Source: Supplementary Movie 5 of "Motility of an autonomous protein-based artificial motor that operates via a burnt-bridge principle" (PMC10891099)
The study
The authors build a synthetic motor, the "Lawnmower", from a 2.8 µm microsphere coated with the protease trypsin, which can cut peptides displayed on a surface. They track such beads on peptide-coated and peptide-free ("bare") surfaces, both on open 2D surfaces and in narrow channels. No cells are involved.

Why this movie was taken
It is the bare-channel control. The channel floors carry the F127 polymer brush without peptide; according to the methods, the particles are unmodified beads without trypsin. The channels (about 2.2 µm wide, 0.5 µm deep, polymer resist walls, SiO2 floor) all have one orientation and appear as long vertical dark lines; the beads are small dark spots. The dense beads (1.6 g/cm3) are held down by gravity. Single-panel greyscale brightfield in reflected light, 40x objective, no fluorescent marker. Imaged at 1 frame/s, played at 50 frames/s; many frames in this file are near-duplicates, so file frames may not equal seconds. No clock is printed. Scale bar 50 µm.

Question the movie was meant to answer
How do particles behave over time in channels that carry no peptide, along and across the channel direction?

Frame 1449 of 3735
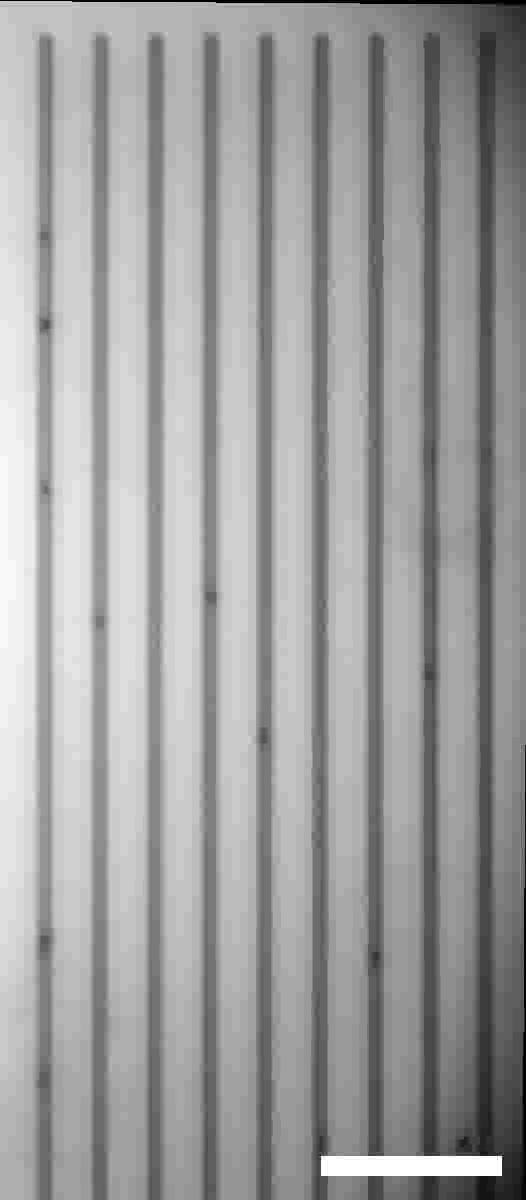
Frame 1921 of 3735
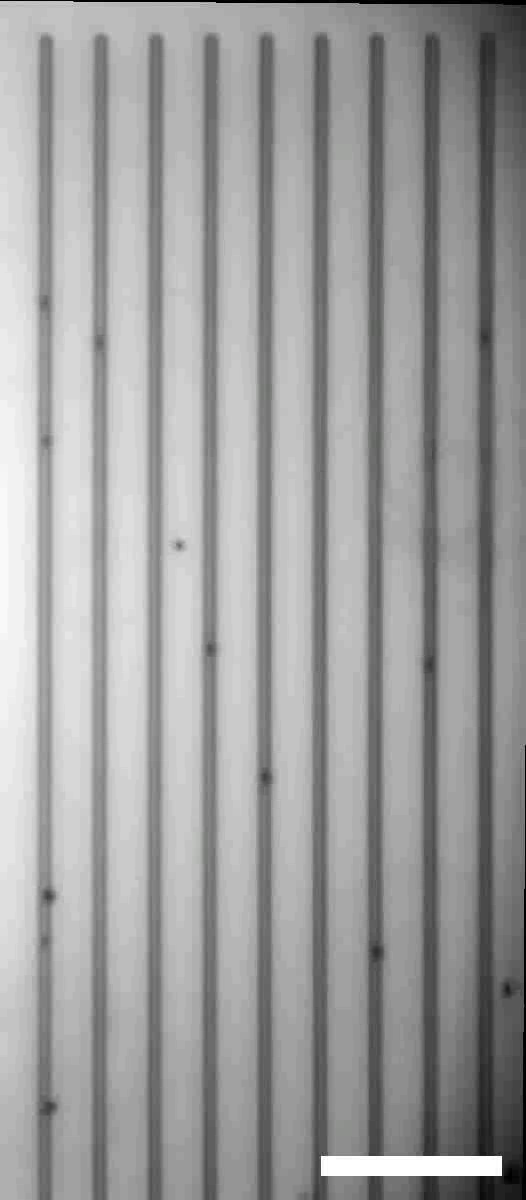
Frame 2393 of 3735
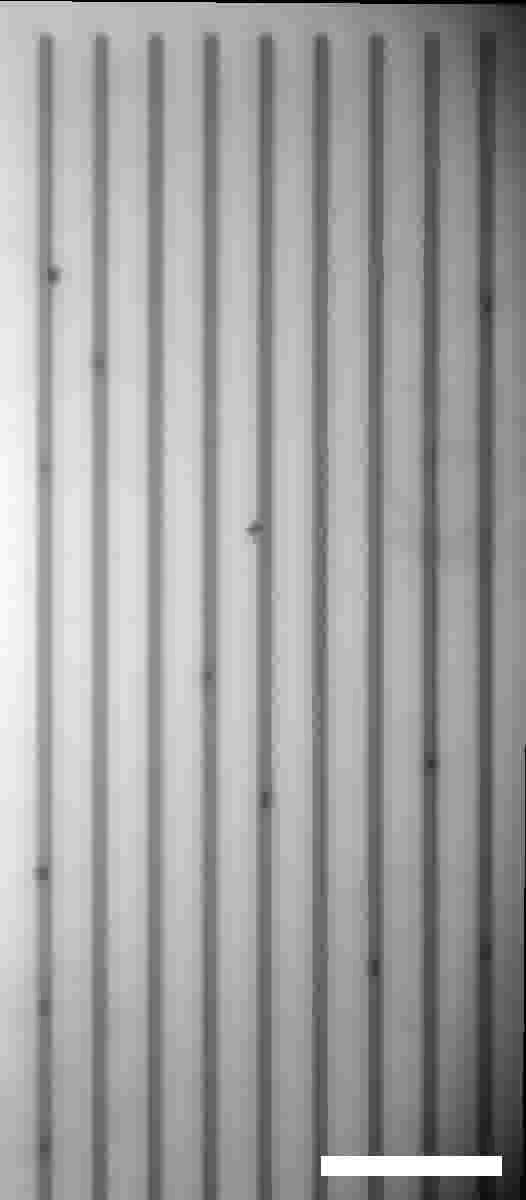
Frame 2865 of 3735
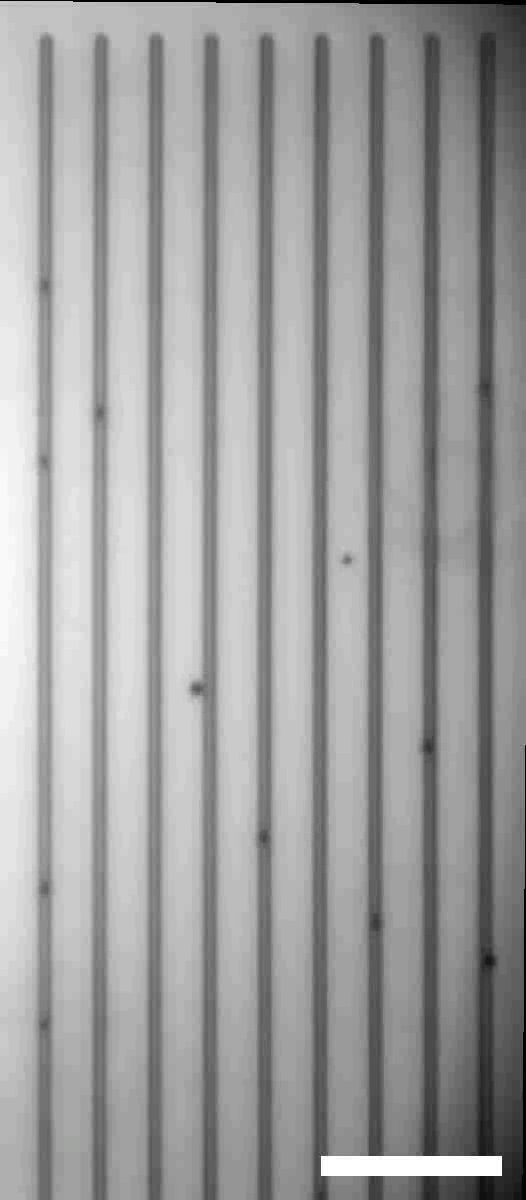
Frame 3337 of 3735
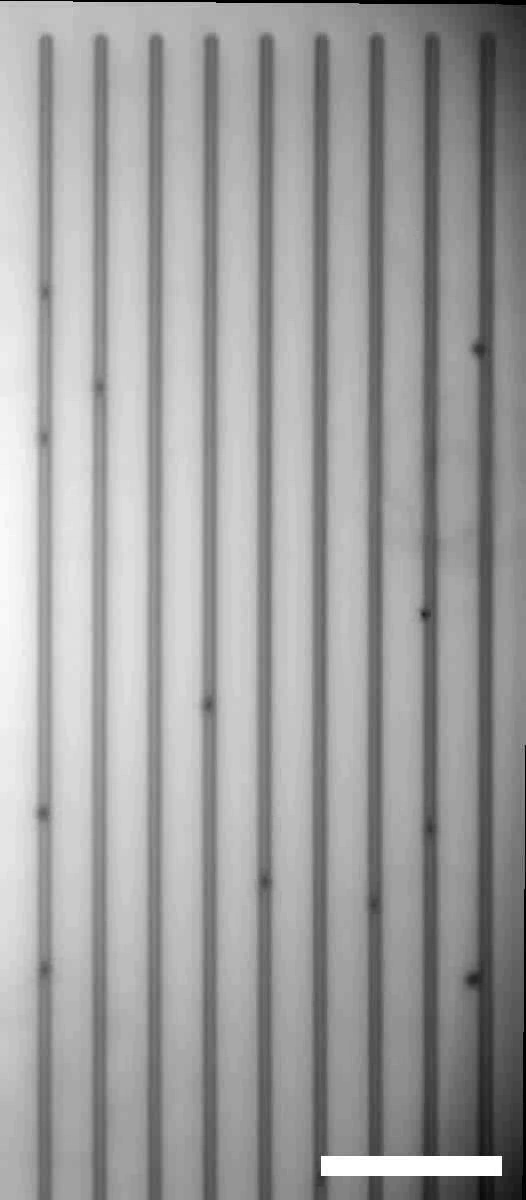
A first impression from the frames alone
The small particle crosses the array almost one way, covering more ground across the channels than along them. Seen: until about frame 1279 the small particle wanders around the first two channels with no net sideways progress. After that it passes channels 2 to 8 in order, with only short returns, and ends beside the eighth. I read about 100 µm of sideways travel in about 2450 frames. Its net axial change over the same frames is under 20 µm and its axial range about 55 µm. This is the reverse of what channels should do, because each one is a trap for sideways motion and leaves axial motion free. Inference: even free diffusion at three times the bead value would give a sideways spread of roughly 40–45 µm, and traps should reduce it. Chance is still possible for one particle (about 2–2.5 sigma). A weak crossflow, convection or a phoretic push toward the dimmer side could act on a light particle that rides higher, while heavy seated beads hardly feel it. The notes recorded each crossing as a sign of a shallow trap but never added them up.

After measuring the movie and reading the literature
Small particle's sideways drift fits weak background flow
One small particle (1 of 1 seen) travelled about 100 µm sideways across shallow channels that barely trapped it, but its random spread was still greater along the channels, and a weak background flow plus luck is enough to explain the drift.

This rests on one particle in one movie, and the tests that would settle the cause (more small tracers, a turned chamber, reversed light) cannot be run.

The first reader noticed that a small, faint particle in the peptide-free control crosses the channel array almost one way, although channels should hinder motion across them and leave motion along them free. The event is real. The particle can be followed without a gap from the first to the last kept frame and is clearly smaller and fainter than the beads. After frame 1279 it ends 104 µm to the right and 24 µm further down, changing bays nine times to the right and twice to the left.

The paradox is weaker than it sounds. At all seven time lags tested the particle's mean squared displacement is smaller across the channels than along them. The channels do act as shallow traps: it spends 31% of its time in them against 25% by area. Only the net sideways displacement is large, one number from one particle. Simulated trap walks without flow reach it over the whole movie in about 3-5% of runs when their steps match the data (6-8% with slightly larger steps). The stronger significance after frame 1279 depends on starting at a turning point; the change in drift there is only about 1.7 sigma, and a fifth of the travel came in one short run.

A weak, ordinary push is enough. The authors report flow of about 0.01 µm/s toward the lower right in the sister peptide sample and suggest residual flow after loading. I measured rightward drift of particles on the resist there at more than five sigma. In the present movie the small particle averages 0.013±0.007 µm/s and interior beads on the resist 0.008±0.006 µm/s (about 2 s per file frame, inferred from bead diffusion). At the bead drift about one simulated particle in five travels as far. The similar rates give no support to a push felt by the light particle alone.

Some measurements go against flow: each unbiased estimate in this movie is two sigma or less, there is no drift before frame 1279, and beads escape channels more often to the left. Chance alone keeps about 25%.

The path is already plotted, though not discussed, as the dark band in Supplementary Fig. 15B, and size-dependent trapping of driven particles is an established subject. What is left is a genuine but ordinary single-particle event. I give a new force on light particles 5%.

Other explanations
1) Pure chance without flow (about 25%). For: one particle, a start picked at a turning point, no persistence, a before/after change of 1.7 sigma. Against: p 0.025-0.05 for the whole movie in matched simulations, and the same direction in Movie 2 and in interior beads.
2) A push specific to the light particle (convection higher up, phoresis, light gradient) (about 7%). For: the particle's central estimate exceeds that of interior beads (0.013±0.007 vs 0.008±0.006 µm/s) and brightness falls to the right. Against: the two agree within error and the visible brightness gradient was there before 1279 without drift. Not tested by any control.
3) Several particles joined (<2%). Against: unbroken track, stable darkness.
4) Stage or image drift (<1%). Against: fixed channels; at 2780-2829 a bead moves left while the small particle moves right.

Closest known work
PMC10891099 (opened): nearest. Same experiment; plots the path and reports flow of this size in the sister sample. Left as new: only the identification and tracking of one small particle and its lateral drift number.
PMC7588430 (opened, passages): simulated driven Brownian particles of different size over optical traps; same idea of size-dependent trapping under a drive, but optical lattices and a known drive, no shallow grooves.
PMC4985627 (search listing only): gravity-driven size-dependent displacement in post arrays; different geometry, known drive.
PMC12127794 (search listing only): colloid in a one-dimensional periodic laser potential; not topographic.

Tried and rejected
Whole-movie median background left too many compression artefacts; a rolling median was used. Step persistence, a clear regime change at 1279, a shared mechanical jolt at 2801-2843 (bead axial steps mostly ordinary; two beads left channels to the left about then) and a rightward bias of bead escapes found no support. First Movie 2 pass used a wrong scale, redone; its highest-variance tracks were faint and short, so none is claimed as a small tracer. First simulations had lateral steps slightly too large (5.1-5.3 vs 4.6 µm²) and so overstated chance; repeated with matched steps. Events shorter than 7 file frames were not tested.

